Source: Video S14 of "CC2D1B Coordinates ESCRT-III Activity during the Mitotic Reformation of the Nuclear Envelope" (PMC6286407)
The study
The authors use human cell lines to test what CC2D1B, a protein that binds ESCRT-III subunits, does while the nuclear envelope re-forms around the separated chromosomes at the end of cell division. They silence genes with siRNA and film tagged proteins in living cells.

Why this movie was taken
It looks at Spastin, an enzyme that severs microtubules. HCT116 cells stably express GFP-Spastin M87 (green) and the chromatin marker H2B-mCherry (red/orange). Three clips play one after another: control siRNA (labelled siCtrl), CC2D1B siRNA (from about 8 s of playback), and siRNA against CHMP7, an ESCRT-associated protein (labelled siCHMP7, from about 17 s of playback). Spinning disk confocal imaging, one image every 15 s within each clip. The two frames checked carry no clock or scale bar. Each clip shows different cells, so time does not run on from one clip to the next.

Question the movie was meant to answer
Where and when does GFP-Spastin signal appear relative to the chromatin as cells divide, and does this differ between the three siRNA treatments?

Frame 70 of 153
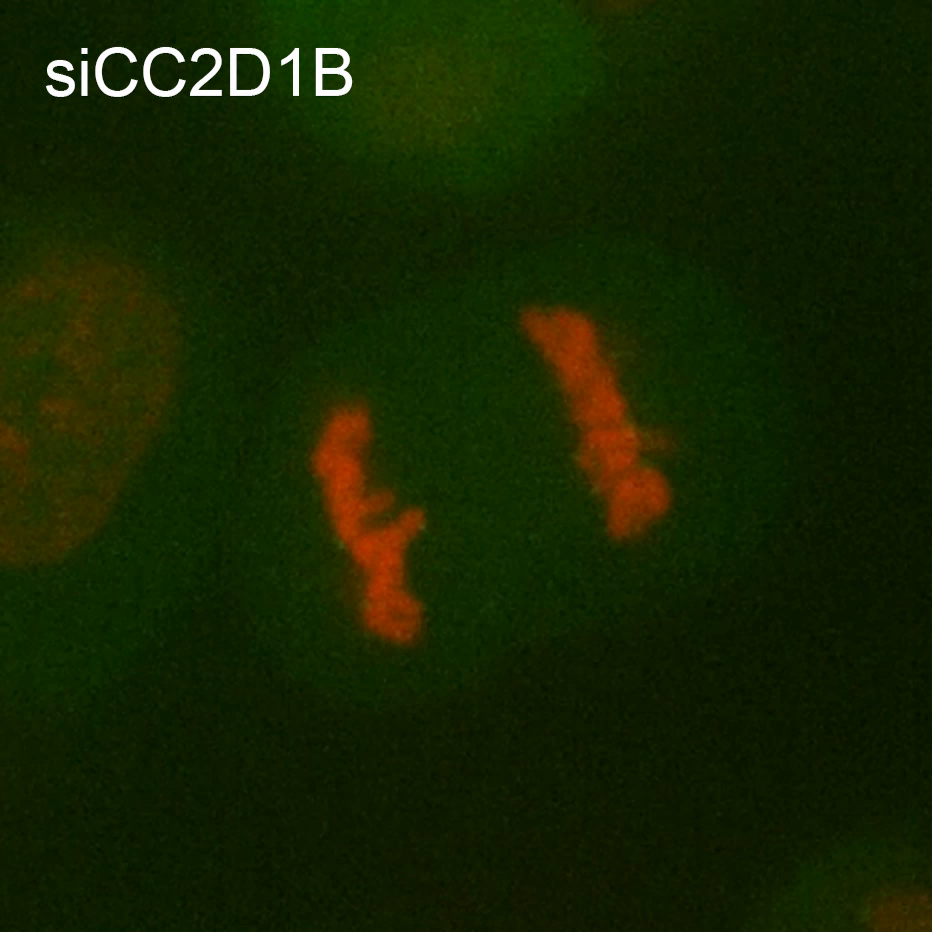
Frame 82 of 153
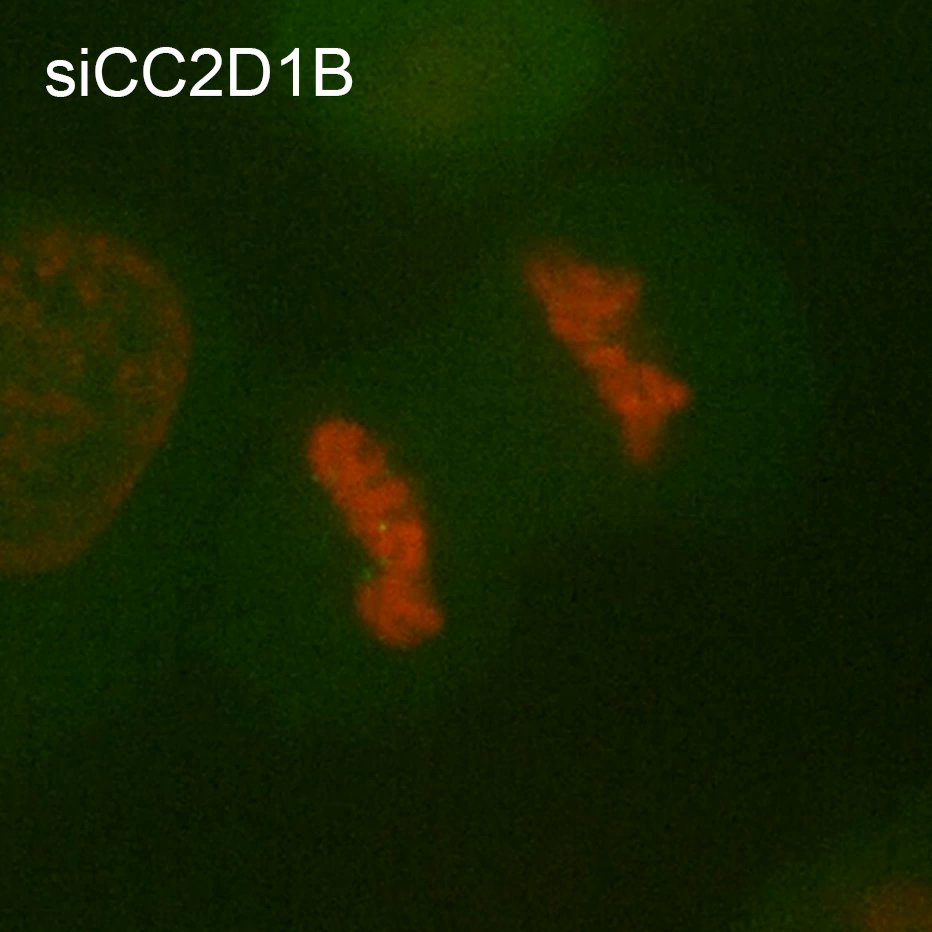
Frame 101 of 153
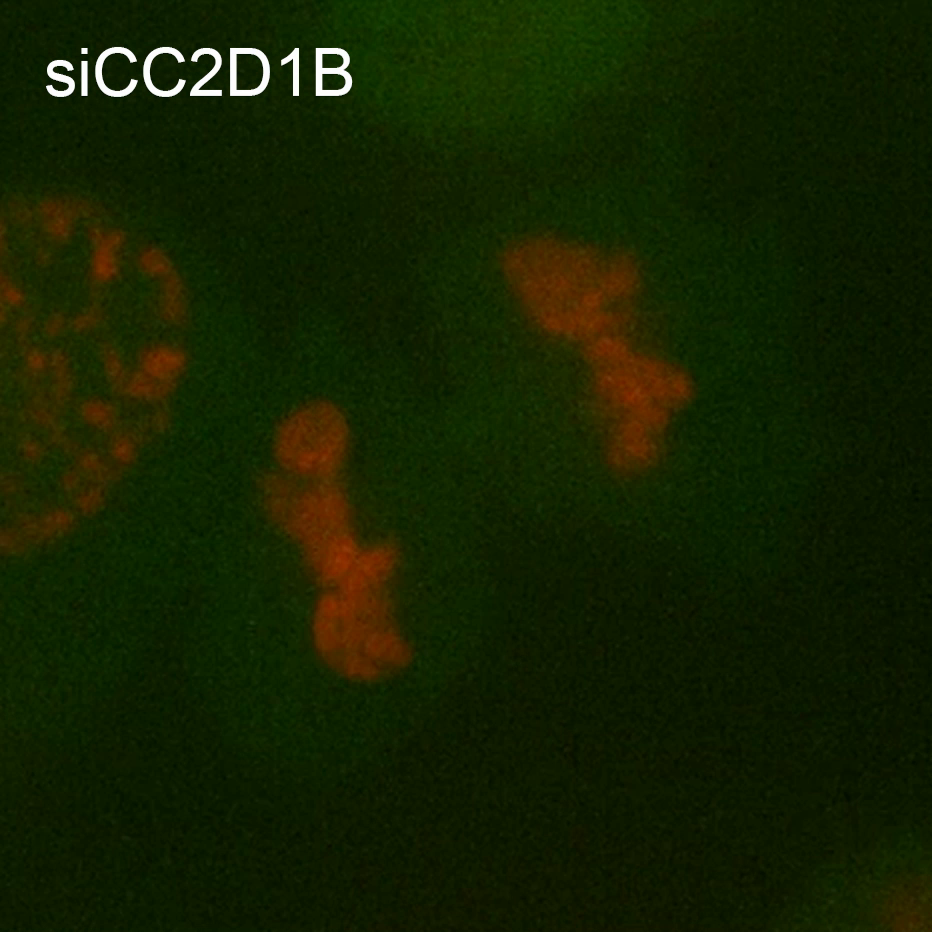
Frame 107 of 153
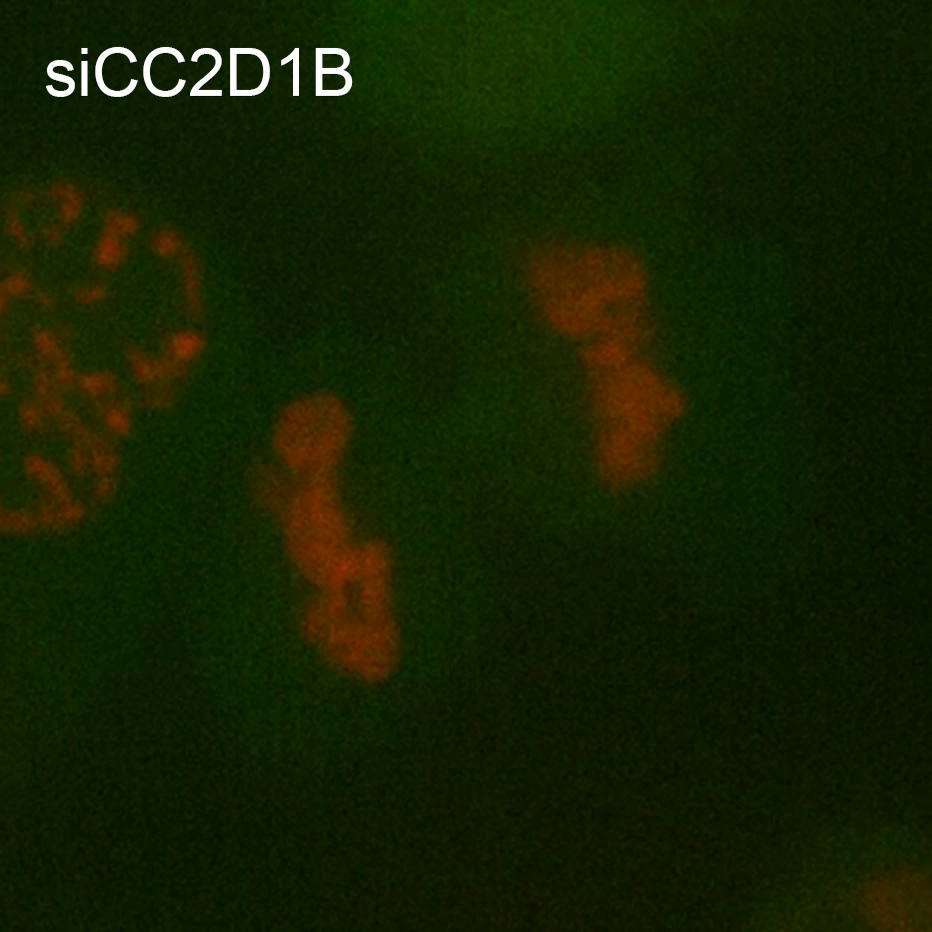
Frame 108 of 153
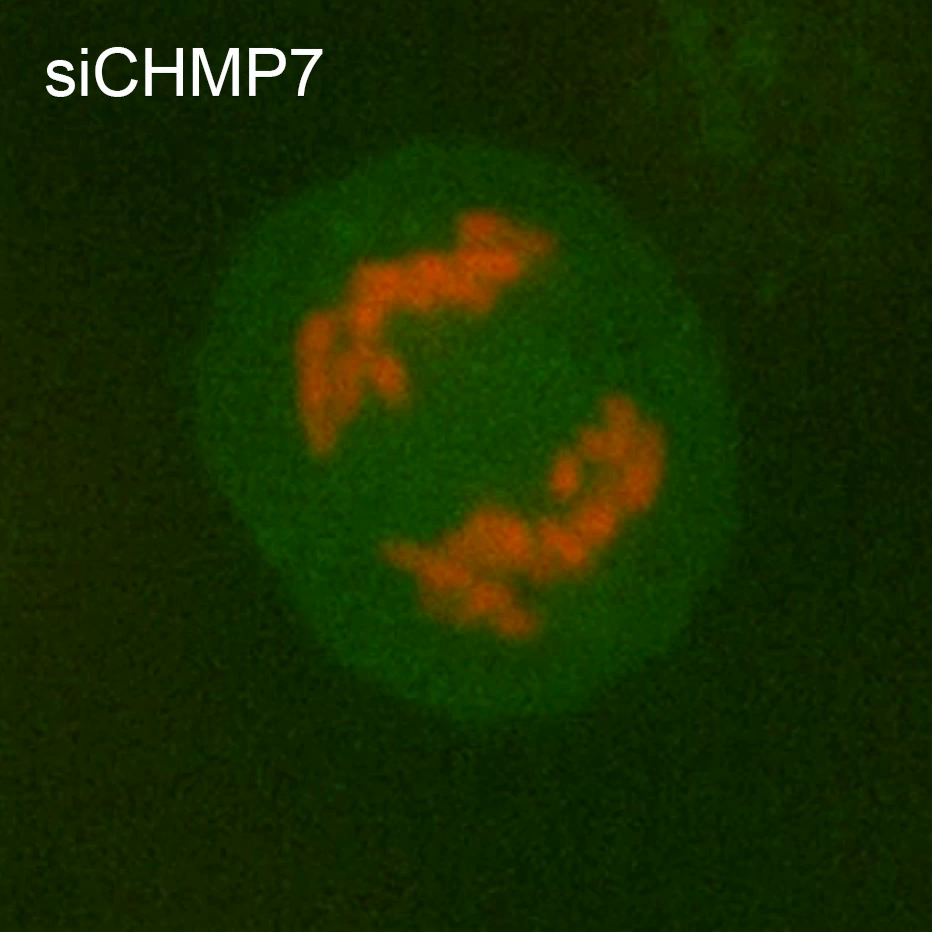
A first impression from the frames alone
Nuclear and cortical exit timetables come apart: Spastin docks early while the furrow is late in the same cell. Seen: in the control, foci appear when the bridge is already narrow and peak as it closes. In the CC2D1B-depleted cell, foci cover both sets around frame 74 with a shallow waist, are nearly gone by frames 83-87, and most ingression comes later. The two shifts go in opposite directions, so a cell that is simply younger or older at the start of its clip cannot explain both. Established: both events need Cdk1 activity to fall, but the furrow also needs midzone signalling. Inference: either CC2D1B loss advances docking and something separately delays the furrow, or severing that starts too early disturbs midzone or astral microtubules and so slows cytokinesis. The late furrow is not explained by CC2D1B's role at the envelope. The furrow was already late before foci were detectable, which argues against Spastin severing as the only cause.

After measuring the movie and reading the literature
Early envelope foci, late furrow: already reported
In one filmed dividing cell lacking CC2D1B, the severing enzyme Spastin gathers on the chromosomes while the cell is still barely pinched, apparently because Spastin comes early and pinching comes late, and the source paper already reports both shifts.

At the end of division a cell rebuilds its nuclei, with Spastin briefly docking on the chromosomes to clear microtubules, and it pinches in two. The first reader noticed that in one cell without CC2D1B these come apart: Spastin docks while the cell is barely pinched.

What cannot be tested comes first. No movie opened shows anaphase onset, Spastin and furrow in one cell, so "early" and "late" rest on where each clip happens to start. Cause is untested.

In this one cell pair the pixels agree with the reader. At matched chromosome separation (242 and 238 px), the control waist falls to 75% at 225 s and foci appear at 435 s, with the waist at 31%. In the depleted cell, foci appear at 300 s with the waist at 83%, and the 75% waist comes at 360 s. A fixed brightness level gives the same order. The one CHMP7-depleted cell pinches like the control and gains almost no foci.

The reader was too quick to exclude age. The depleted cell separates slowly from its first frames and stalls near 260 px, so it may be older. A third clock, chromatin re-expansion, is nearly level at 1.1x area but disagrees between sister sets at 1.05x.

Across other movies, the waist is wider at foci onset than in the matching control in 2 of 2 measured (S9, S10), and in S8 by eye. The furrow is later on the clip clock in 2 of 2. Foci are earlier in 1 of 2: S9 yes (375 to 255 s), S10 no (330 versus 345 s). On the chromatin clock S10 reverses: foci early, furrow slightly early too. So the two opposite shifts repeat together in only 1 of 2.

The paper already contains the finding, with far more cells: premature Spastin recruitment (Fig 6B, n = 18 and 30), a 1 min longer anaphase-to-furrow gap (Video S11, Figs S4B-D), and the argument that the gap is too small to explain the recruitment. Video S11 agrees by eye in one cell each. The S4 graphs were not supplied. ER deposition is unshifted while CHMP4B is early, though in HeLa and plotted against the furrow.

Early severing as the cause of the late furrow is disfavoured: the waist lags before foci are detectable, and the paper finds less Spastin and more persistent tubulin.

What is left is small. Furrow-anchored plots merge a late furrow with early docking, and the share due to the furrow varies from none to all across three cell pairs, depending on the clock. The nearest other paper opened, PMC8324300, concerns CHMP7 phosphorylation and uses the same furrow clock.

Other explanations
1. The depleted cell is older at clip start and only its furrow is late, with recruitment on time. About 20% for this cell. For: it separates more slowly from the first frames (238 to 249 px in 60 s, control 241 to 274) and plateaus near 260 px; one sister set re-expands early (1.05x); S10 foci are not early on the clip clock. So the first reader's dismissal of cell age is too strong. Against: 1.1x re-expansion at 450-465 versus 495 s, S9, and population ER and emerin data.
2. Premature Spastin severing slows the furrow. About 5%. Against: the waist is already wider than control before foci are detectable; the paper finds less Spastin and more persistent spindle tubulin after CC2D1B siRNA. Untested by co-depletion. The one siSpastin cell seen starts at unknown age and shows nothing about furrow onset.
3. Cell-to-cell variation, crowding or off-target siRNA sets the SIZE of this cell's furrow delay (not exclusive with the above). About 40%. For: 135 s exceeds the paper's 1 min mean gap; the cell lies against neighbours; its separation stall is absent in S9 and S10 depleted cells.
4. Focus or projection artefact: about 3%; both daughters gain and lose foci together.

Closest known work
PMC6286407 (source, opened): both shifts reported in populations, and compared with each other in the text. It does not plot recruitment and furrow from anaphase onset in the same cells; nothing else is left as new.
PMC8324300 (opened by search terms): phosphomimetic CHMP7 is recruited later, with furrow ingression as the exit clock. Same clock and process, different protein; the matched passages do not mention CC2D1B or a furrow delay.
PMC12607486 (review, opened by search terms): CC2D1B cited only as controlling ESCRT-III accumulation; no furrow timing returned.
PMC4697852 (abstract only): CC2D1A/B in the endocytic pathway.
Searches on CC2D1B with furrow or cytokinesis timing returned no other match.

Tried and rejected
A fixed-midpoint waist gave noisy late values and was replaced by the narrowest width near the equator. Chromatin separation as sole age clock: rejected, because the S14 depleted cell elongates slowly. Chromatin area as a third clock: single-plane and inconsistent between sister sets, kept only as weak evidence. Separation stall as a repeated phenotype: rejected, S9 and S10 depleted cells reach 392 and 371 px. Premature severing as cause of the late furrow: disfavoured by order of events and persistent tubulin, not tested. My earlier statement that the late furrow gives half or more of the shift in these cells was wrong for S9 (38%) and is withdrawn. S15: only one cut detected, labels read by eye.

